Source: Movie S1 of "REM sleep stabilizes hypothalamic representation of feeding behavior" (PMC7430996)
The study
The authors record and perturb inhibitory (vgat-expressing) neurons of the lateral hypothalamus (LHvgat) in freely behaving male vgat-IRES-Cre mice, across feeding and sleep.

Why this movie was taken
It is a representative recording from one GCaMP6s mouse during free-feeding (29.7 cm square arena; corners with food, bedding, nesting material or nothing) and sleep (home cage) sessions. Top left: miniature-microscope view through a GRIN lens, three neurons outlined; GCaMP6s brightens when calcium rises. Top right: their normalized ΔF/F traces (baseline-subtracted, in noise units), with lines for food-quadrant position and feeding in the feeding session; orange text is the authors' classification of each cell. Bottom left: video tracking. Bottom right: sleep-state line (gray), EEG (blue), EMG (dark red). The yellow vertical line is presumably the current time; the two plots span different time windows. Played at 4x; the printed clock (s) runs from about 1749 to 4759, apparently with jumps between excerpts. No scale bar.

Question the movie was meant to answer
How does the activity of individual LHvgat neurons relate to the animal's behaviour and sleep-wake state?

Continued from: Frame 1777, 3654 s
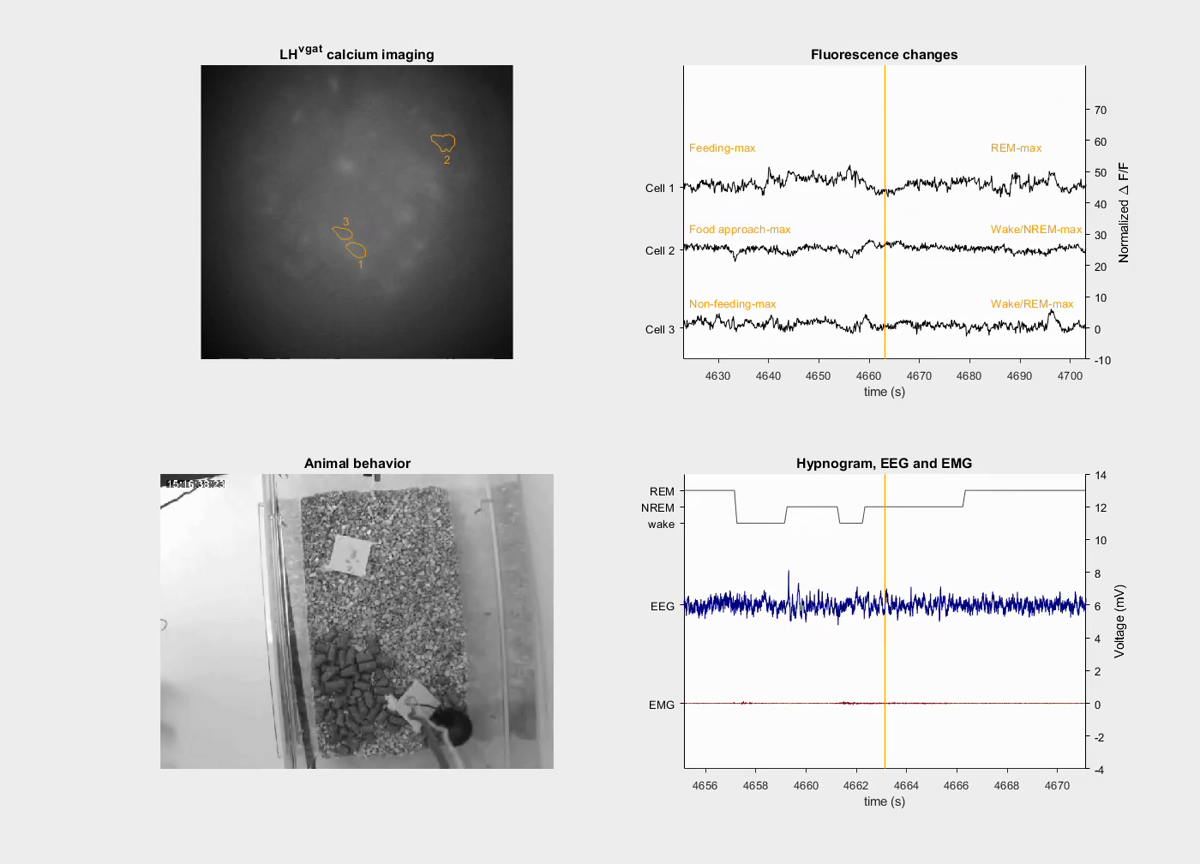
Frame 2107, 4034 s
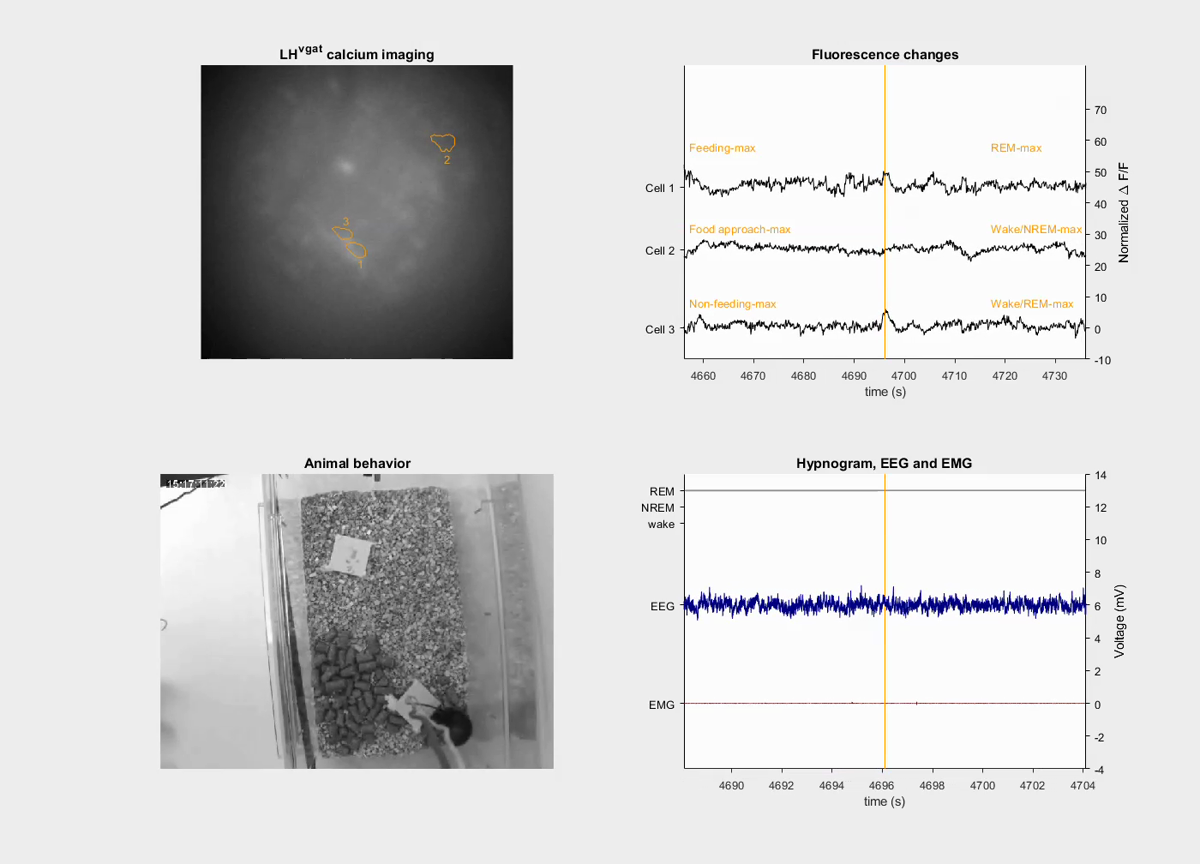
The mouse has stayed in REM for about 30 s (4666 to 4696 s on the plots' clock), curled, with the EMG nearly flat. The repeat test supports cell 1's REM drive only weakly: it recovers about 2-3 units from its post-awakening trough, partly before scored REM, then fluctuates near its earlier NREM level, with brief peaks around 4688 and 4696 s. Its input in REM may be intermittent rather than a steady on-state. Cell 2 sinks slowly by about 2 units while the field slowly brightens, still its mirror image, so this cannot be read as inhibition of the cell in REM.

Cell 3 fires its clearest sleep transient, about 5 units at 4696 s, so REM can probably recruit it without exploration. Cell 1 peaks alongside it, suggesting shared input, although hazy fluorescence around this neighbouring pair could contribute.

The large unlabelled neuron gives the stronger repeat. It begins to brighten about 6 s after scored onset in the miniscope view (about 3 s if the view lags the plots), reaches roughly four times its resting contrast around 4676-4685 s and fades while REM continues. This time it starts after onset rather than before, so it probably marks an early REM phase rather than triggering REM.

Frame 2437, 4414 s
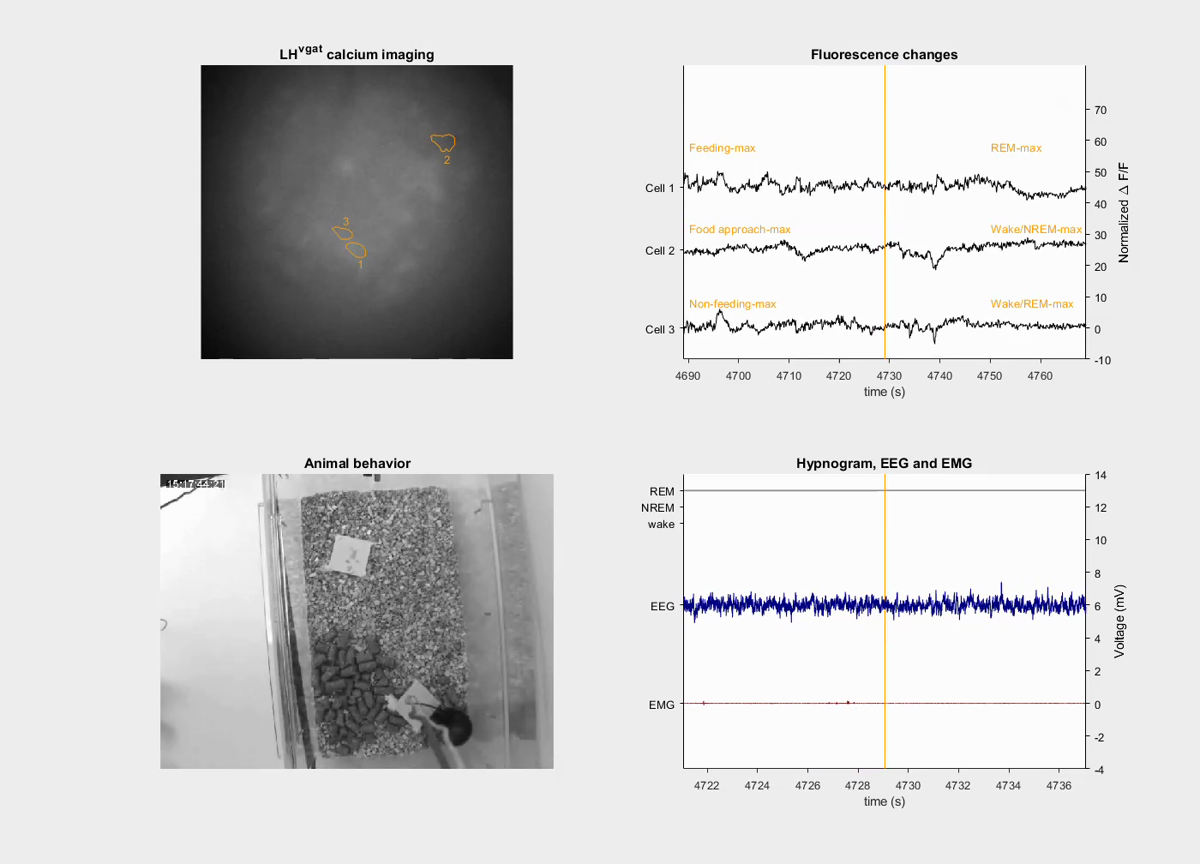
The mouse stays in REM throughout, about 63 s on the plots' clock (now 4729 s), curled with only tiny EMG twitches, yet its LHvgat field keeps fluctuating. Cell 1 peaks again by about 3-4 units near 4705 s, then settles around its earlier NREM level. This fits intermittent REM input better than a sustained drive, and its REM preference still looks modest.

The clearest event is a flare of the whole field, about 25%, peaking at 4716 s in the miniscope view and strongest around the middle of the field rather than uniform, so it probably comes from out-of-focus LHvgat neurons and processes. Cell 2's trace rises slightly to about 4709 s, falls some 5 units by 4713 s and recovers within about 5 s, mirroring this dimming and flare with the same 3 s lead. Background subtraction is therefore the likelier cause, not inhibition. Larger EEG waves around 4704-4708 s came shortly before, but one coincidence cannot link them. Cell 3 does not repeat its 4696 s transient.

The large unlabelled neuron has fallen close to its resting level by about 4703 s. Its later wobble, near the field flare, is only a small fraction of its earlier peak, so its strong activity was confined to the first part of this REM episode.

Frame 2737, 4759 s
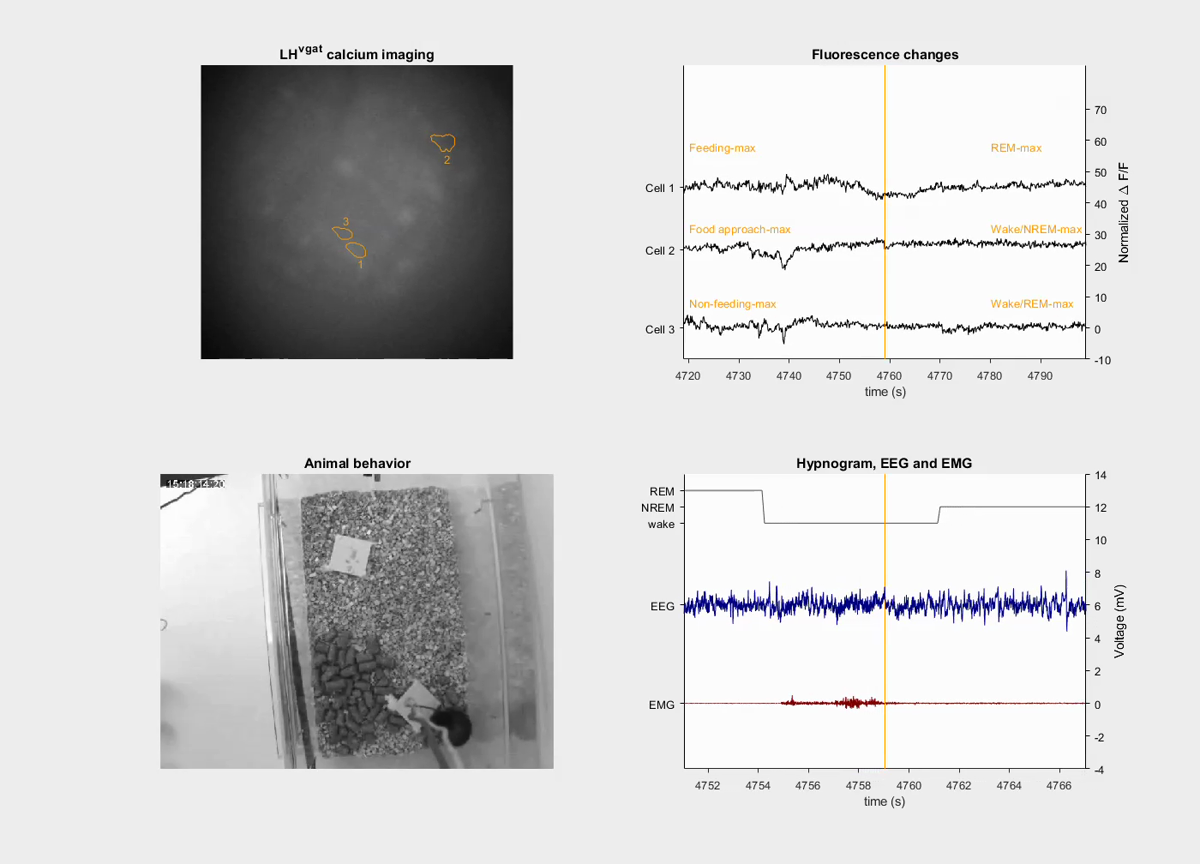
The mouse stays in REM until about 4754 s on the plots' clock, then wakes briefly, and LHvgat activity shifts with this change. In the miniscope view the whole field brightens from about 4736 s, by some 40% at its 4742 s peak, most strongly around cell 1, then fades before waking. With the EMG nearly flat, this probably reflects a burst in out-of-focus neurons and processes, so REM activation here is episodic.

Cells 2 and 3 dip sharply together at about 4739 s on the traces, which matches the peak of this glow once the 3 s offset is allowed for. Imperfect background subtraction explains the dips better than inhibition, and cell 2's slightly higher level afterwards follows the dimmer field.

Cell 1 rises slightly, then loses about 5 units from roughly 4750 to 4757 s. On the plots this begins before scored waking and the EMG bursts at 4755-4758 s, suggesting that internal drive is withdrawn as REM ends, but the offset between traces and miniscope view makes the lead uncertain. Cell 3 remains flat. The large unlabelled neuron brightens only weakly, and another spot, between cells 1 and 2, becomes clearer in waking.

Beyond the time line, cell 1 is still low as NREM is scored at 4761 s and climbs back towards its mid-REM level by about 4768 s. Its trace is lowest around awakening, while its REM preference over NREM remains weakly supported.

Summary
LHvgat neurons are intermingled inhibitory cells that probably receive different inputs, so neighbours can be recruited by different behaviours. All times are from the plots' clock. While the mouse was awake in the bedding corner, cell 3 fired large transients (about 1725 and 1763 s). Cell 2 stepped up about 10 s before food-quadrant entry (1772 s), sagged during the crossing, peaked near 1785 s, and was low once eating was established. Cell 1 stayed flat on arrival at food, then rose by roughly 20 units with eating, fell during the pause (1830-1844 s), and rose again with the second bout.

After the change of session, the mouse slept curled up. During the first REM episode (4637-4657 s), cell 1 averaged only about 2 units above NREM. In the longer REM episode (4666-4754 s), it fluctuated near its NREM level, and cell 3 fired a small transient at 4696 s. Cell 1 was lowest around the awakenings. The whole field flared repeatedly in sleep, most strongly near 4742 s in the miniscope view, and cell 2's sleep trace mirrored these flares, so its sleep changes are not safely its own.

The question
The movie answers the question partly. For feeding, it shows clearly that individual LHvgat neurons prefer different phases of behaviour within continuous wakefulness: cell 3 away from food, though with smaller transients while eating (frame labelled 1749 s), cell 2 during approach (2129 s), and cell 1 during eating (2508, 2888 and 3130 s). For sleep it is weaker. Cell 1's feeding activity and small REM elevation (3654 s), and its fall around REM's end (4759 s), suggest one neuron can serve both states. But the changes barely exceed background fluctuation, cell 3's REM preference rests mainly on one transient (4034 s), cell 2's sleep preference cannot be judged, and traces and miniscope view are about 3 s apart in this session. One mouse, three chosen cells and short excerpts show correlation, not causation or population proportions.

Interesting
1. Cell 1 is not locked to scored eating. It declined from about 1817 s, before the first bout ended, and jumped near 1873 s, about 9 s before the third was scored. It may track chewing, taste or anticipation. I am confident of the mismatch, unsure of its cause. Jaw-muscle EMG, close-up video and intra-oral taste delivery would separate these.

2. A large unlabelled neuron may be the movie's clearest feeding-and-REM cell. It brightened during eating, mostly late in bouts when EMG was quiet, and, by position probably the same cell, similarly strongly early in both REM episodes. I am confident of the brightening, less of the identity across sessions. Registering cells across sessions and recording many bouts would test it.

3. The whole field flared repeatedly in sleep, by about 40% near 4742 s, without matching muscle activity. LHvgat recruitment may come in bursts, perhaps with phasic REM; in other work bulk GABA-cell calcium there peaks in REM (PMC7946974). The same glow makes background-subtracted traces dip, as in cell 2, so apparent REM inhibition needs care. Two-photon imaging with eye-movement and theta recording could separate these.

